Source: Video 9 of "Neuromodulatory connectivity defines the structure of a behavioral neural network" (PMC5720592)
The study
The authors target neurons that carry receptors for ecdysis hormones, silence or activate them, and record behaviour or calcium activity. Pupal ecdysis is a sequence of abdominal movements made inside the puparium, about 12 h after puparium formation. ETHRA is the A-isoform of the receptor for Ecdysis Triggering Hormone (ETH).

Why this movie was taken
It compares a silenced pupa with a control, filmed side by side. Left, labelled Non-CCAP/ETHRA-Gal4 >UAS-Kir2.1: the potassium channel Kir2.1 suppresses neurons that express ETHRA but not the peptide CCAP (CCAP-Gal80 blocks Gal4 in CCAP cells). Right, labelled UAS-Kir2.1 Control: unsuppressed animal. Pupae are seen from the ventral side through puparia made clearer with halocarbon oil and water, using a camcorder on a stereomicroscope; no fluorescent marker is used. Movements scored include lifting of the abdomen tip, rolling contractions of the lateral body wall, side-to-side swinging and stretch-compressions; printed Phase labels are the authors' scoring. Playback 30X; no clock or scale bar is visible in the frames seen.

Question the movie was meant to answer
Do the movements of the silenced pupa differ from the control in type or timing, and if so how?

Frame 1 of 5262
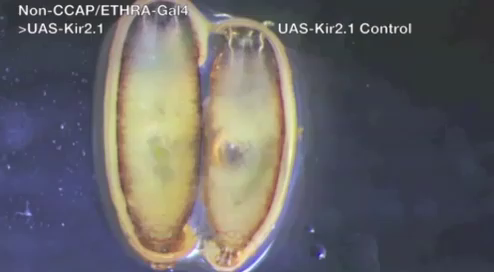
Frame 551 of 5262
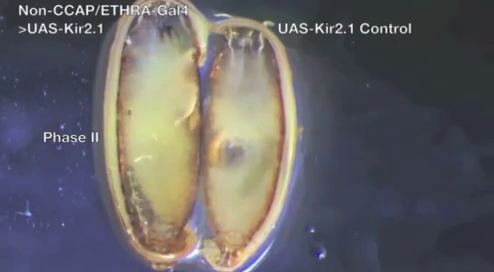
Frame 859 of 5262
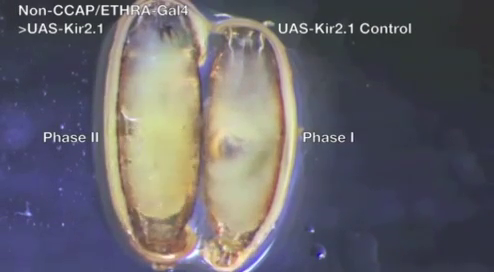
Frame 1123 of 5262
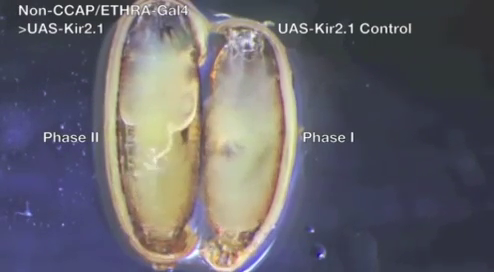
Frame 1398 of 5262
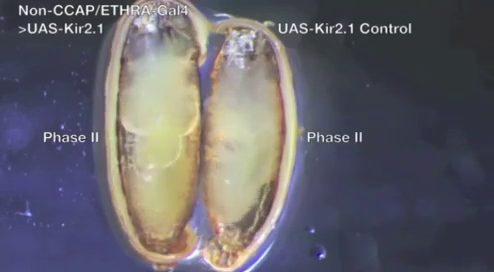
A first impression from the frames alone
Phase I is cut to about 0.4 of control length although its lifting rhythm looks ordinary. Seen: the labels give about 260 frames of Phase I in the silenced pupa against about 640 in the control, and tip lifts repeat at roughly 30-50 and 30-40 frames. Inference: the silenced cells may restrain the switch to swinging rather than generate lifting, so CCAP-cell drive could start early. ETH-responsive kinin neurons are a possible group but are not identified here.

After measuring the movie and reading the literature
Silenced pupa's first movement phase is shorter
In the one silenced and one control pupa filmed here, the silenced animal's opening abdomen-lifting phase is scored at about 0.4 of its neighbour's length, as the authors report, and the sampling is too coarse to say whether its lifting rhythm is normal.

Before it swings its abdomen, a Drosophila pupa lifts the abdomen tip off the end of its case and rolls the body wall forward. This movie shows one pupa whose ETHRA neurons outside the CCAP group are silenced, beside one control.

Two tests failed, and they limit the finding. First, whether the lifting rhythm is ordinary cannot be measured. Only one frame in nine is available; when I thinned two other movies to similar spacing, the apparent lift interval grew about 1.7- to 2.8-fold. The silenced value (48 s, 4-5 cycles) and the control value (32 s, windows 22-42 s) are both open to that error. Second, no step in motion marks the start of the silenced pupa's Phase I; it is already moving in the first frames. Its start rests on the label and on the posterior air pocket, which is absent at frame 1 and opens by frames 37-73.

The shortening itself holds in 1 of 1 pair. By the labels, Phase I lasts about 261-279 frames against 630-657, a ratio of about 0.41. Motion steps, measured without the labels, put the switch to Phase II at about 280-325 and 1369-1378.

It is also the stated message of the movie. The paper reports 3.82 +/- 2.8 against 7.42 +/- 3.5, p=0.0137, in Figure 7D. That ratio is 0.51; this control is about one SD long if playback is 30 frames per second, which gives 7.5-8.6 min in three other unsilenced pupae. Group spreads overlap.

The reader's interpretation, that these cells restrain the switch rather than generate lifting, is undecided. Impaired initiation or maintenance is favoured because only 10 of 15 silenced animals executed Phase I. Yet activating the group did not induce Phase I, and early release of CCAP drive would also shorten it: activating ETHRA/CCAP cells ends Phase I, and silencing MIP cells outside the CCAP group accelerates the switch, with a leak caveat. Against a simple brake, the group includes eclosion hormone neurons, and Eh mutants lengthen pre-ecdysis. Late onset, bloating and an unmatched control genotype remain open.

Seen: a shorter Phase I in one pair. Untested: rhythm, cause and mechanism. The nearest other paper, Kim et al. 2015, already proposes inhibitory input to these switch neurons and a kinin role, so this is an ordinary confirmation. Imaging CCAP neurons while these cells are silenced would decide between the accounts.

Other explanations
Not exclusive of each other. (1) Released restraint, the reader's idea: silenced cells hold back CCAP/bursicon neurons, so Phase II starts early (about 0.3). For: forced CCAP-cell activation ends Phase I; pertussis toxin in CAMB neurons and MIP;CCAP80>Kir2.1 accelerate the switch. Against: 5 of 15 with no Phase I need the switch to precede lifting; the MIP driver leaked into CAMB cells, by its authors' caveat; eclosion hormone neurons in the silenced group are thought excitatory, and Eh mutants have longer pre-ecdysis. The needed test, CCAP imaging during silencing, cannot be run here.
(2) Later Phase I start with unchanged switch time (about 0.2): ETH receptor knockdown in kinin neurons shortens pre-ecdysis, explained that way. ETH release time is unseen.
(3) Phase I start missed (about 0.1 as a material contributor): the silenced pupa was already moving at the first frames; pocket opening argues against much lost lifting.
(4) Bloating (about 0.1): paper says it is not the cause; PMC5158135 attributes kinin effects mainly to diuresis.
(5) Background (about 0.1): Supplementary file 1 lists the control as w1118; UAS-Kir2.1; UAS-Kir2.1, the figure as CCAP-Gal80; Kir2.1.
(6) Long control: explains 0.4 rather than 0.51, not the effect.

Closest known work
PMC5720592 (source, opened): same genotype, movie, direction. Differs from the reader only in the explanation, loss of maintenance rather than restraint.
PMC4581697 (opened, passages), nearest other paper: kinin ablation makes 25% skip pre-ecdysis; ETHR knockdown in kinin neurons shortens it; silencing MIP cells outside the CCAP group accelerates the switch, and inhibitory input to CAMB neurons is proposed. So both the restraint idea and the kinin candidate are in print. Differs: kinin ablation gives variable (2.8-21.9 min) and slow (0.8 vs 3.6 per min) pre-ecdysis; drivers are not ETHRA.
PMC5158135 (opened, passages): CCAP response depends on other ETH targets; Eh mutants lengthen pre-ecdysis.
PMC8331185, PMC8716061, PMC12393706 (not opened, abstract openings only).
Left as new: nothing shown; only the untested assignment of restraint to this ETHRA population.

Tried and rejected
Lift period from frame differences, side pockets, spectra and principal components: too few cycles, and thinning breaks the measure in 2 of 2 movies tried (Videos 8, 1). Column tip-edge detector: jumps between fixed edges before the control's Phase I and after the silenced pupa's Phase II. Bottom-strip periodicity in Videos 1, 3, 8 sat on static cuticle, discarded. Motion-step test for the silenced Phase I onset: no step. Tip lifting is detectable as such: control motion SD 4.17 in Phase I, 0.65 before. No duplicate adjacent frames among those sampled. Seven searches found no other paper on this exact genotype.

